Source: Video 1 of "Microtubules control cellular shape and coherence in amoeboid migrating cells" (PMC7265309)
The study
The authors use mouse dendritic cells, which crawl in an amoeboid way, to ask what microtubules do to cell shape when cells move through geometrically complex spaces. They film cells in microfluidic channels and pillar arrays, under agarose and in collagen gels.

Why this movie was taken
It follows microtubule growth in a cell whose protrusions must bend around corners. A dendritic cell, with no drug treatment mentioned, migrates in a hexagonal array of interconnected channels toward a soluble gradient of the chemokine CCL19. It expresses EB3-mCherry, which marks growing microtubule plus ends; intensity is shown in false colour (dark purple low, yellow-white high). The paper identifies the brightest spot radiating plus ends as the microtubule organizing center (MTOC). The yellow line appears to be the cell outline, but the caption does not say so. Single panel, spinning-disk microscope. Scale bar 10 µm. The printed clock runs 00:00 to 42:10, apparently min:s; the caption gives 2-s intervals, which does not fit the clock and frame count.

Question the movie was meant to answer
How are growing microtubule ends distributed among the cell's protrusions as the cell and its MTOC move, and does this relate to protrusion shape or behaviour?

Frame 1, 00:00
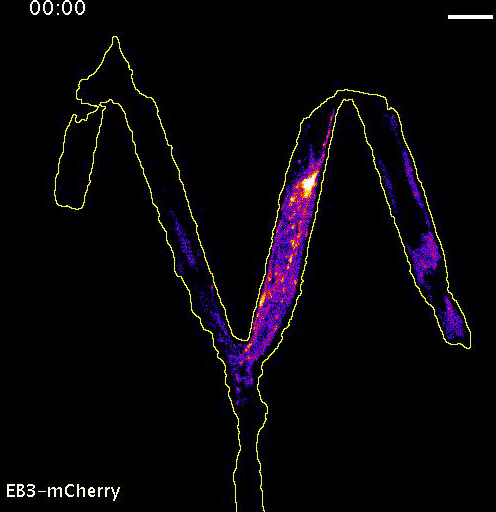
This dendritic cell has spread into several channels of the hexagonal maze at once, so it must coordinate protrusions that bend around corners and compete to become the front. Such amoeboid cells move by actin flow and actomyosin contraction with little adhesion, while microtubules usually radiate from one MTOC, with their plus ends growing outward. EB3 binds the growing plus-end cap and leaves it as growth stops, so its comets report active growth, not the whole microtubule network. The movie asks which protrusions receive these ends as the cell follows CCL19.

At the start, if the line is the cell outline, the cell has branches in four directions from two junctions, one of them hooking around a distant corner. The MTOC sits in the central segment, near the corner leading to the branch beside it. Growing ends fill this segment down to the lower junction, and one file runs from the MTOC along the wall toward the near corner. Beyond the junction EB3 fades: the long hooked arm carries only faint signal near its base and the lower arm little past its entrance. The branch around the near corner holds diffuse patches, perhaps cytosolic EB3, with few distinct comets. Growth is therefore already uneven, but one frame cannot show which branches are advancing or retracting.

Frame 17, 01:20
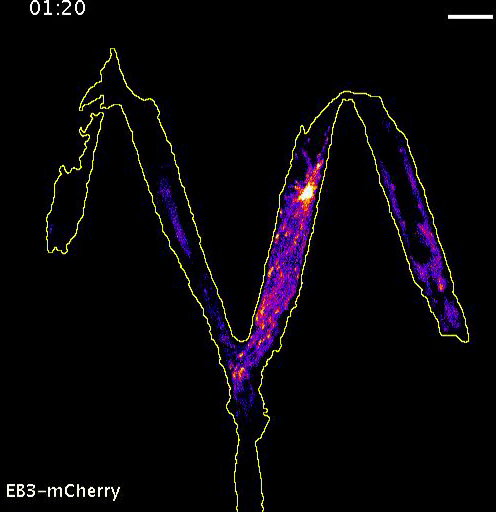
The cell is extending the arm that holds almost no growing microtubule ends. The hooked arm's tip steadily pushes about 10 µm along its channel, while the outline behind it becomes ragged and thinner, though that raggedness flickers. Almost no EB3 is detected beyond the faint streak nearer its base, so this advance does not seem to need dense plus-end growth at the tip. Actin polymerization probably drives it, as in other amoeboid cells, but actin is not labelled here.

The opposite branch, around the near corner, stays nearly still. Its EB3 now borders an elongated dark zone that has extended toward the tip, possibly the nucleus excluding EB3. A few brighter spots beside it suggest some plus ends do grow there, so the patches may not be purely cytosolic.

The MTOC drifts only about 2 µm toward the lower junction, where comets continue to arrive. Microtubule growth thus stays concentrated in the central segment while the far tip explores.

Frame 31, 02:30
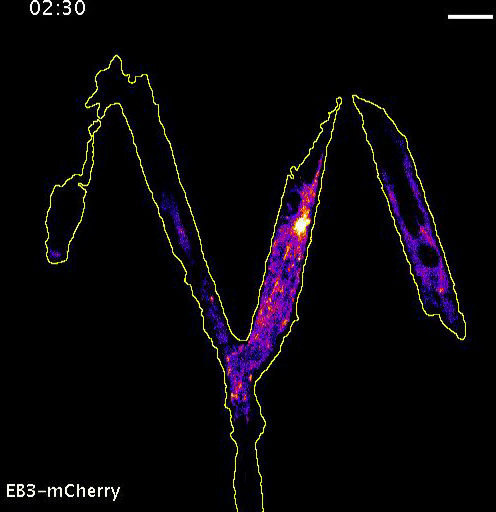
The cell is pulling its centre away from the near corner and toward the lower junction. The MTOC stays almost still for about 35 s, then travels roughly 6 µm in the next 35 s, trailing a tapered file of EB3 along the wall. Behind it the cell narrows, and its link around the corner thins until the outline breaks. The branch beyond keeps its dark zones, and a few comets run along it in both directions, although it shows no bright MTOC of its own. Those microtubules may therefore grow from non-centrosomal sites. The branch may hang on by a tether too thin to detect, or it may be a second cell, which would make my earlier assignment of it wrong.

Ahead of the MTOC, comets remain dense and more now cluster at the lower arm's entrance, with an isolated spot in the hooked arm's base. The hooked tip gains only about 2–3 µm, then stalls as its neck thins to a strand. Both thinning necks are poor in comets. In other work, losing microtubules releases GEF-H1, which activates RhoA and contraction (PMC7900162); that may be happening here, but the movie shows only the association.

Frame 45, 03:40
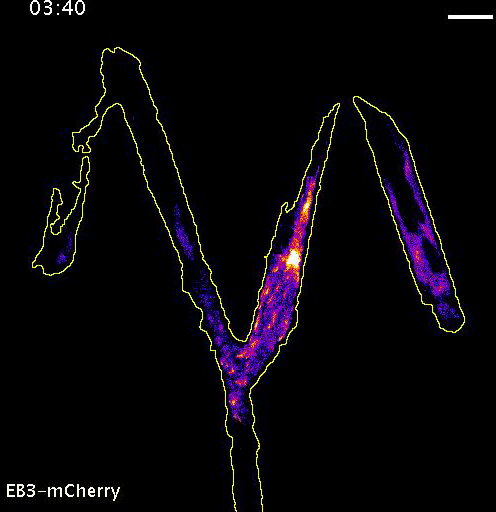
The cell keeps drawing its centre toward the lower junction, but in a burst that runs down: the MTOC covers most of a roughly 7 µm step in the first half of this interval, then slows and is nearly still by 03:40. The broad cell body shrinks back behind it, while a thin tail stays against the wall near the corner. The EB3 file stretches along this tail and has gained a second, weaker bright spot, perhaps a bundle of microtubules lagging behind the MTOC.

Ahead, comets align along the segment, yet they reach no farther into the lower arm than before. The whole array is therefore not simply carried forward; plus ends probably stop growing near that entrance. Rear contraction or dynein pulling on microtubules could move the MTOC, but neither is visible.

The hooked tip creeps only 2–3 µm and its trailing side wastes away, with only faint EB3 present. The branch beyond the corner does not follow the MTOC, so whether it belongs to this cell remains open.

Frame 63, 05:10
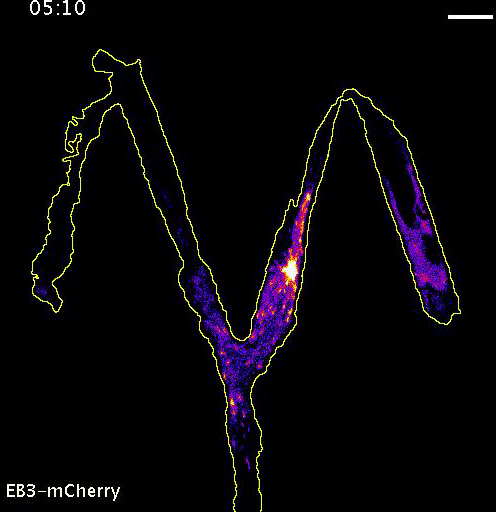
The cell is now sending growing microtubule ends into the lower arm. The EB3 comets there reach about 10 µm deeper, mostly in the last 30 s, while the MTOC drifts only about 2–3 µm toward the junction. Plus ends are therefore outrunning the MTOC, probably as microtubules lengthen along the arm, so the entrance is no longer the limit it seemed. Hazy EB3 also fills the hooked arm's base, perhaps cytoplasm flowing in, but its isolated streak farther out disappears.

The hooked arm regains its width, and its tip advances steadily by about 8 µm, with almost no EB3 beyond the base; my earlier reading that it was wasting away was wrong. A small side bud also pushes out at its corner. Thus scarce comets do not commit an arm to retraction.

By 04:55 the outline again joins the branch beyond the near corner, favouring a thin tether within one cell, although two touching cells remain possible. That branch's tip withdraws only slightly.

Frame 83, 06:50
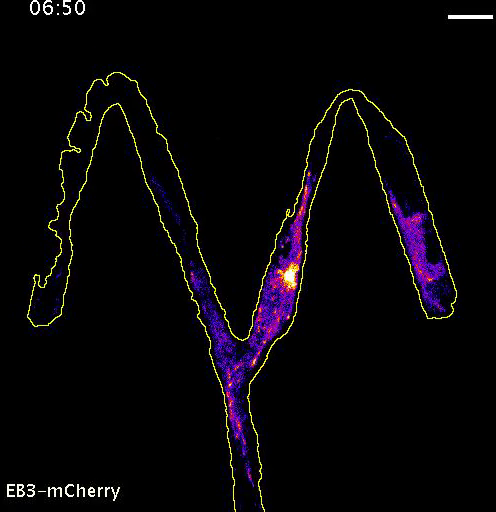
The cell is holding its MTOC nearly still, within about 1–2 µm, while growing microtubule ends build up in the lower arm. Comets stream from the junction down this arm at about 0.3 µm/s, in denser files along the wall, probably because more microtubules follow the same route; the deepest gain only about 2–3 µm. Growth also continues the other way, as the file behind the MTOC extends a few micrometres toward the near corner.

Growing ends now also turn at the junction into the hooked arm. Several comets run outward through its EB3-filled base and stop at a common edge about 24 µm from the junction, still far short of the distant corner. Beyond that edge faint EB3 reappears along the distant streak, so it had not been permanently lost. The arm's tip creeps about 3–4 µm with little EB3, while its corner bud collapses, so the cell is pruning one local protrusion as the arm persists.

Beyond the near corner, EB3 along the outer wall disappears and the upper dark zone loses its border, weakening my earlier reading of that zone as a nucleus. The outline still links this branch to the cell, apart from brief gaps around 05:40, but one cell or two remains unresolved.

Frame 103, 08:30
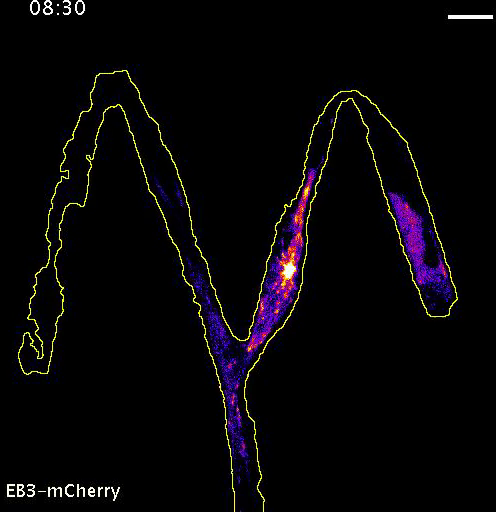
The cell is shifting microtubule growth away from the lower arm and back around the MTOC, with no matching shift in MTOC position (about 1–2 µm toward the near corner). Comets in the lower arm stay bright until about 07:40, then thin out and dim. The deepest clear spots end up several µm shallower, and the junction also loses signal. The build-up I described there was thus temporary. Over the same period, the file leading from the MTOC toward the near corner becomes brighter and denser. Probably fewer plus ends are growing into the arm, though microtubules that have paused or drifted out of focus would look the same.

Meanwhile the hooked arm's tip advances steadily by about 11 µm, its fastest stretch since the start, with virtually no EB3 past the faint streaks near its base. Its neck narrows but does not break, so extension again looks independent of dense plus-end growth.

Beyond the near corner, the branch holds its length and its EB3 looks smoother, with few distinct comets. Its dark zone persists, keeping a nucleus possible.

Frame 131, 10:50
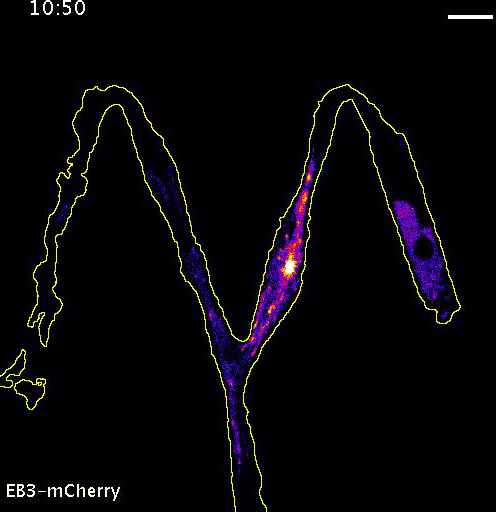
The cell is now losing visible continuity in the arm it extended fastest. The hooked arm's tip gains about 8 µm, mostly by 09:40, then splits into lobes heading different ways, perhaps at a channel junction. Behind it the neck thins and breaks, rejoins as a strand by 10:05, then opens again and stays open through 10:50. The tip may be shedding as a fragment, or hanging on by an undetectable tether. Contraction or over-stretching could cause this; with few microtubules there, weak coordination with the cell centre is plausible but untested. Faint EB3 appears past the distant corner by 10:50, still far behind the break, too diffuse to call comets.

The MTOC stays put. Comets remain dense toward the near corner and junction, while the lower arm keeps a thin, dim file.

Beyond the near corner, the dark zone has rounded to about 5 µm within smooth, comet-poor EB3. It could be a nucleus or a large vacuole.

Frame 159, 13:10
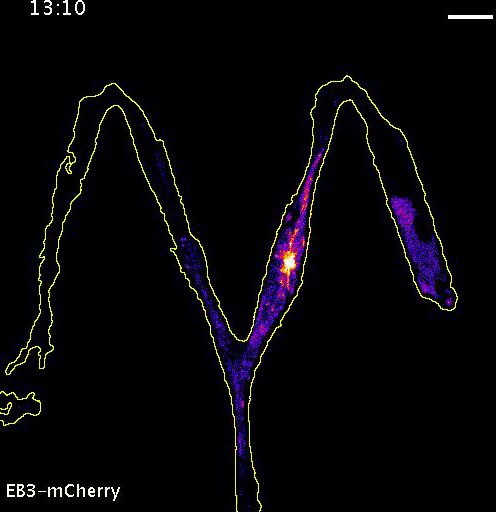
The cell is letting microtubule growth toward the junction subside while the file toward the near corner persists. Comets are strong down to the junction until about 11:35, then thin and dim until mostly haze and scattered spots remain by 13:10, also in the lower arm. The near-corner file reaches roughly 3 µm farther, as the MTOC drifts only about 1 µm that way. Because that file stays bright, bleaching alone is unlikely; growth has probably been redistributed. In the hooked arm's base the edge of the EB3-filled zone creeps outward, from about 28 to 32 µm from the junction, with occasional comets running up to it.

The hooked arm does not collapse: it evens out and its forked end gains about 3–5 µm, still almost without EB3. The outline repeatedly reconnects with the distal piece between 10:55 and 12:50, for a frame or so at a time, then separates. A thin tether therefore seems likelier than the lasting break I suggested.

Beyond the near corner, the branch tip withdraws about 3 µm while the bend itself widens from about 3 to 4 µm, so some contents may be shifting into the corner. The round dark zone opens along the outer wall, and small EB3-excluding spots sit at the tip; a shifting vacuole seems possible, but a nucleus is not excluded.

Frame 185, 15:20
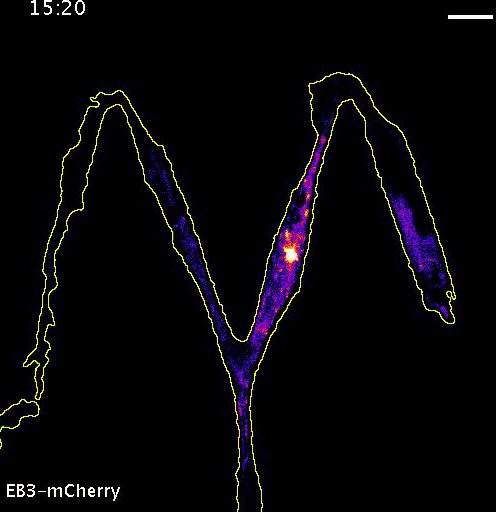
The cell renews microtubule growth toward the junction while still feeding the near-corner file, so the subsidence I described was temporary. Comets repopulate the path from the MTOC to the junction between 13:30 and 14:15, and by 15:20 thin, dim files run several µm farther down the lower arm. The near-corner file extends about 2–3 µm as the MTOC drifts about 2 µm that way. Growth thus seems to fluctuate on both sides of a nearly stationary MTOC, without settling on one direction.

The hooked arm trims its fork to a single tip, then regains several µm to reach the distal piece. Their outlines meet around 14:00, part, and touch again by 15:20, favouring a thin tether. In the arm's base the EB3-filled zone extends about 5 µm farther outward, with comets ending at its edge; growing ends are gaining ground there, though none marks the tip.

Beyond the near corner, the branch tip splits around 14:15 and one lobe advances about 3 µm, while the bend swells to about 5 µm across, almost without EB3. The cell is probably pushing cytoplasm into the junction. EB3-excluding spots multiply at the tip, and similar round gaps enlarge beside the MTOC. They are probably vacuoles, perhaps macropinosomes, though other organelles are possible.

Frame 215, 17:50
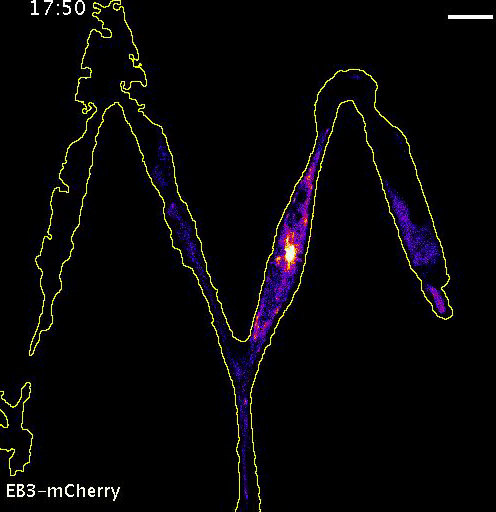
A second cell may be entering the maze and meeting this one at the hooked arm's distant corner. The channel walls, drawn briefly at 16:45, show a further channel opening above each corner. An outline with almost no EB3 appears in the one above the distant corner at 16:35, comes within a few µm by 17:00, and merges with the arm by 17:25. Its roughly 10 µm jump in 25 s is fast for a crawling dendritic cell, so faint signal crossing the outline's threshold could contribute.

The hooked arm thickens midway, but its tip alternately joins and leaves the distal piece, ending about 6 µm short. A thin tether remains possible, though less supported. Comets recur in the arm's base and its EB3-filled zone creeps about 3 µm outward, yet no growing end detectably reaches the corner.

The MTOC stays put, feeding both sides. A thin file reaches about 7 µm deeper into the lower arm, and single comets come within a few µm of the near corner's apex but none visibly passes it. The bend there keeps swelling, to about 6 µm, still nearly free of EB3. In the branch beyond, the split tip consolidates into one lobe with an EB3-rich streak. The small EB3-excluding spots give way to a dark band behind it, perhaps as vacuoles fuse or move.

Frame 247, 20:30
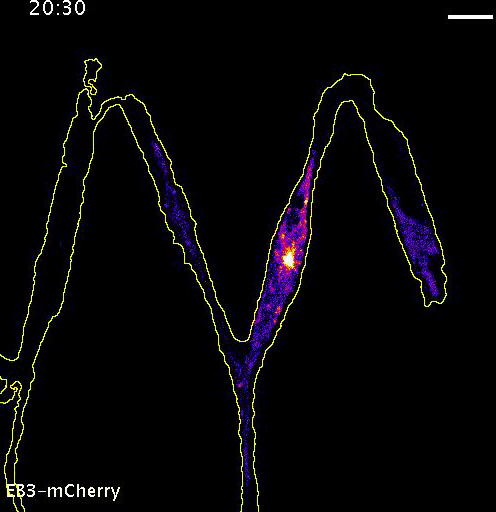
Material at the distant corner appears to be leaving the channel above and filling the hooked arm's far limb. The upper lobe shortens by about 13 µm, mostly after 19:10, tapering to a small bleb, while the far limb broadens, joins the distal piece by 18:45 and reaches down the next channel to the field's edge by about 19:15, although the outline there opens again at times. This could be a second cell crawling past the corner and drawing in its rear, or this cell retracting a side lobe and redistributing cytoplasm. The rejoined limb weakens my shed-fragment idea, unless the piece belongs to the other cell.

From 19:35 the bend itself thins to a strand of about 1–2 µm, either a tether or two cells touching. Growing ends keep pushing outward in the arm's base: the EB3-filled zone gains about 5 µm and single comets go farther, to about 16 µm from the corner, but none detectably rounds it.

The MTOC drifts only about 1–2 µm toward the junction, and the near-corner file shortens by several µm. Beyond the near corner, the branch tip withdraws about 3–4 µm, mainly after 19:10, as EB3 closes the dark band behind it; shifting vacuoles remain plausible.

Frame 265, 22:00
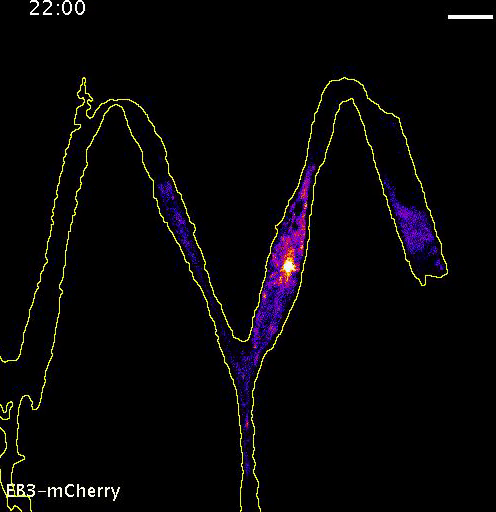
The cell is withdrawing the branch beyond the near corner. Its tip retreats about 5 µm and blunts, while the EB3 inside shifts 2–3 µm toward the corner and the streak at the tip breaks up, mostly after 21:15. Contents and tip moving the same way suggest contraction emptying the branch back into the cell, although a separate touching cell reversing would look similar. Distinct comets are absent there and the near-corner file still does not round the bend, so retraction coincides with scarce growing ends. The hooked arm shows that scarcity alone does not force it.

At the distant corner, the remaining upper lobe is drawn in by 20:45; a detached outline flickers in the channel above around 21:25–21:40, and a small spike stands at the corner at 22:00, so that channel is not quite empty. The thin bend persists, while the far limb spreads at the next junction. Faint EB3 in the arm's base retreats about 8 µm toward the cell centre, mainly by 21:00, so growing ends lose the ground they had gained there.

The MTOC drifts under 2 µm toward the lower junction. Isolated spots recur in the lower arm without reaching deeper, indicating sparse, intermittent growth.

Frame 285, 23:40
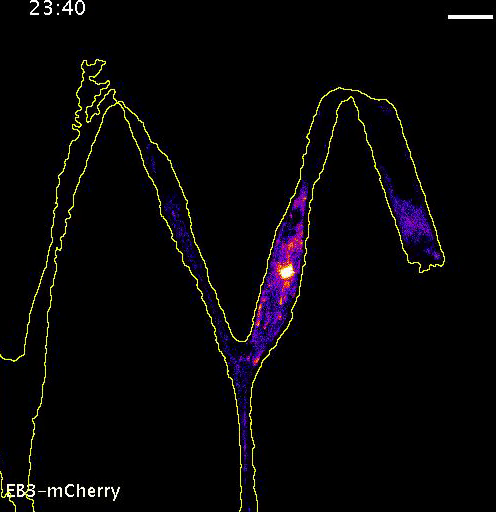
The cell is drawing its side branches inward while the limb beyond the distant corner stretches thin. Beyond the near corner, the branch tip withdraws another 2–3 µm, its EB3 shifts about 2 µm back, and the bend thins from roughly 4–5 to 2 µm. This fits continued retraction, possibly by contraction, within one cell. The near-corner file, meanwhile, shortens by several µm, mostly late.

The far limb still spans the next junction and reaches the field's edge, but its middle narrows from about 4–5 to 2 µm and its link at the bend to about 1 µm, while a small lobe grows back into the channel above. Cytoplasm is probably moving outward and leaving a stretched neck, or a second cell is crawling away. No growing ends are detected there.

In the arm's base, an EB3-poor swelling shifts toward the junction. A faint streak appears beside it by 23:25, reaching several µm past the main EB3; a few plus ends may be growing there, or cytoplasm may be squeezing past.

The MTOC drifts just over 1 µm toward the junction, where aligned comets sharpen by 23:40 without filling the lower arm.

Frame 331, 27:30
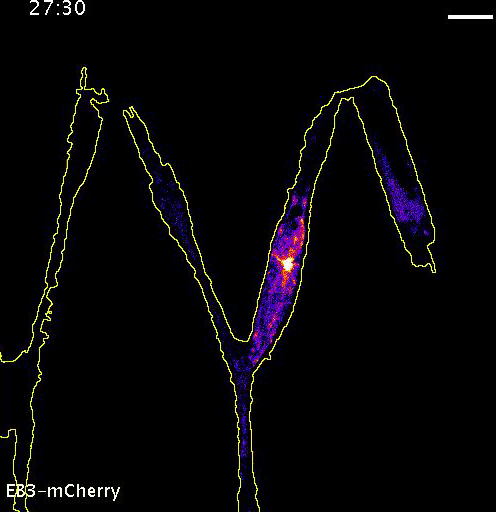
The cell, or two touching cells, has come apart at the distant corner. The link at the bend opens by about 24:10, closes for a moment at 26:30 and is open again at 27:30, leaving a gap of about 4 µm. The near stump tapers and withdraws about 2 µm, while the far limb stays long and almost free of EB3. A stretched neck may have been pinched off, or two cells may have separated; the momentary closure favours an almost undetectably thin tether or renewed contact over a clean break. No growing ends visibly reach the gap.

Beyond the near corner, the branch's EB3 shifts another 3 µm or so toward the bend and tapers along the inner wall, yet its tip hardly withdraws. Contents and tip are therefore no longer moving together. The bend stays about 2 µm thick, and a bud pushes out 4–5 µm at its outer side.

The MTOC drifts under 2 µm toward the near corner. Comets brighten along that wall by 26:50, and those toward the junction thin, then recover by 27:30. Growth continues both ways from this nearly stationary centre.

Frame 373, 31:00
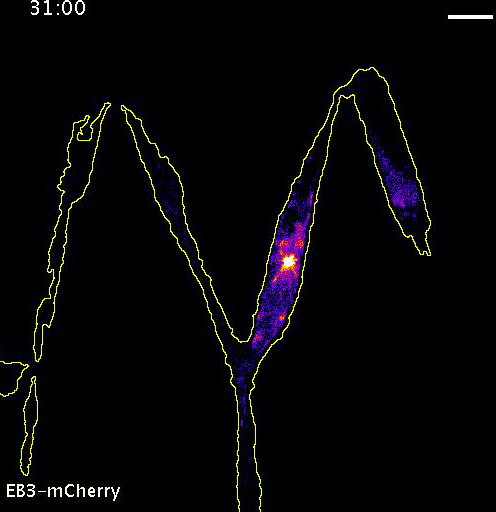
The cell keeps drawing in its side branches while the MTOC stays within about 1 µm of its place. Beyond the near corner, the branch's tip and EB3 both shift roughly 3 µm toward the bend, so contents and tip move together again, as contraction would produce. The bend nearly pinches shut between about 29:15 and 30:35, then holds at a little under 2 µm as the outer bulge broadens; cytoplasm may be squeezing through.

The far limb is also failing. Its distant end leaves the field's edge by 28:05, then the limb thins until its outline breaks at the next junction by 31:00, with almost no EB3 throughout. Yet at the distant corner the pieces rejoin briefly, at 29:50–30:05, before reopening, which again fits a thin tether or renewed contact between two cells.

Growing ends flicker on both sides of the MTOC. A bright comet enters the lower arm at 28:05, but the file there then dims and ends several µm shallower, so growth does not settle in that arm.

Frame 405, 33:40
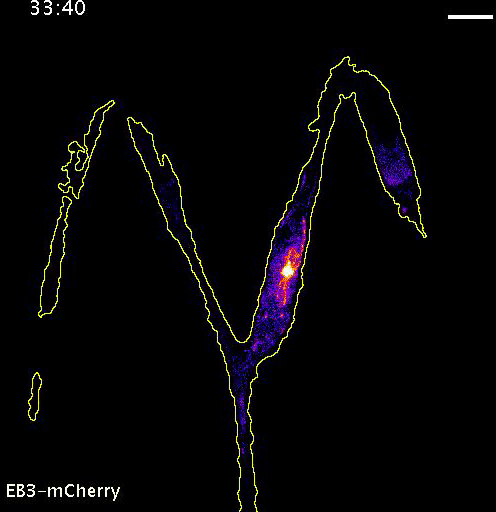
The cell's branch beyond the near corner is emptying toward the bend, which reopens instead of pinching off. From 31:55 the EB3-poor bulge widens the bend, rounds it and pushes roughly 8–10 µm toward the central segment with a small spur at its front. The branch's tip and EB3 follow by about 4–5 µm. Contraction squeezing cytoplasm back into one cell would do this, but so would a second cell crawling around the corner behind the first. The blunt, advancing front makes that more plausible than I allowed.

Thin EB3 files flank an EB3-excluding gap, perhaps a nucleus or vacuole, but do not visibly enter the swelling, so dense growth does not lead this advance either.

The MTOC drifts about 2 µm toward the lower junction, and a faint file again runs about 6 µm deeper into the lower arm. The far limb rejoins by 32:45 but breaks and shrinks by 33:40, and the hooked arm's stump withdraws about 3 µm.

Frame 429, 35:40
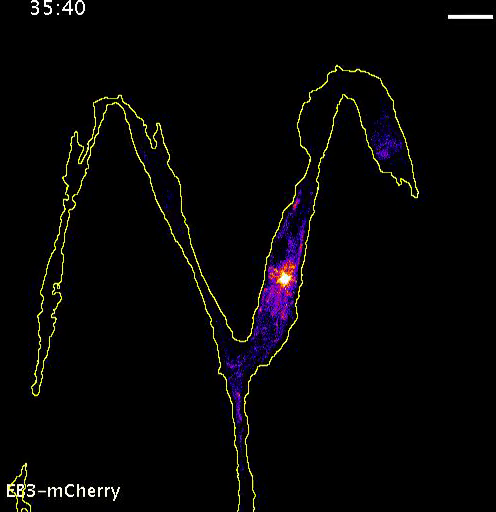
The cell is emptying its branch beyond the near corner faster. The ragged tip withdraws about 7–9 µm and its EB3 shifts about 5 µm the same way, while the EB3-poor swelling at the bend broadens into a smooth, rounded bulge about 8 µm wide by 35:20. The constriction ahead of it moves about 6 µm toward the MTOC. Contraction at the tip probably squeezes cytoplasm into the bend, where the neck of about 2–3 µm leading to the central segment restrains it; a second cell pushing behind the first remains possible. Comets run along both walls up to that neck, around rounded EB3-excluding gaps, but none visibly enters the bulge.

The far limb keeps failing. It reconnects with the piece left beyond it by 34:45, which makes it look longer, but its farthest end withdraws about 8 µm overall. At the distant corner it rejoins the regrown stump by 34:45 and again at 35:40. Because EB3 there is almost absent, the outline's breaks may partly reflect weak signal.

The MTOC drifts just under 2 µm toward the lower junction. Comets thicken along that path, yet the lower arm's file gains little depth.

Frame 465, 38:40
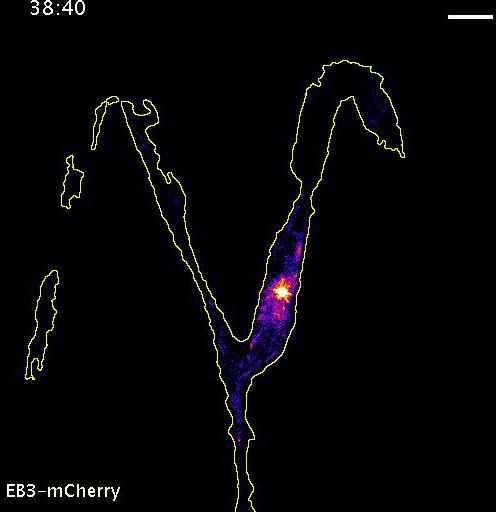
The cell, or a second one following it, is still emptying the branch beyond the near corner. The tip withdraws about 9 µm, mostly by 37:40, then nearly stalls, while the constriction in front of the bulge moves steadily about 5 µm toward the MTOC, staying 2–3 µm wide. Contraction at the tip could push the contents forward. Yet the branch's EB3 shifts roughly 7 µm toward the bend and fades without the bulge brightening. Dilution or lost microtubule growth would explain that, but a poorly expressing second cell also fits; the bulge could even contain a nucleus excluding EB3.

The MTOC keeps moving, about 3 µm toward the lower junction. Growth recedes along the outer wall behind it, while a file persists along the inner wall and comets continue toward the junction. The lower arm stays sparsely supplied, and faint EB3 reappears in the hooked arm's base.

The far limb's outline separates again by 36:10, then breaks into dark pieces that shorten. The hooked arm's own stump withdraws from the distant corner by 36:55 and hooks around it again by 38:40. Shedding is possible, but weak signal could also explain the breaks.

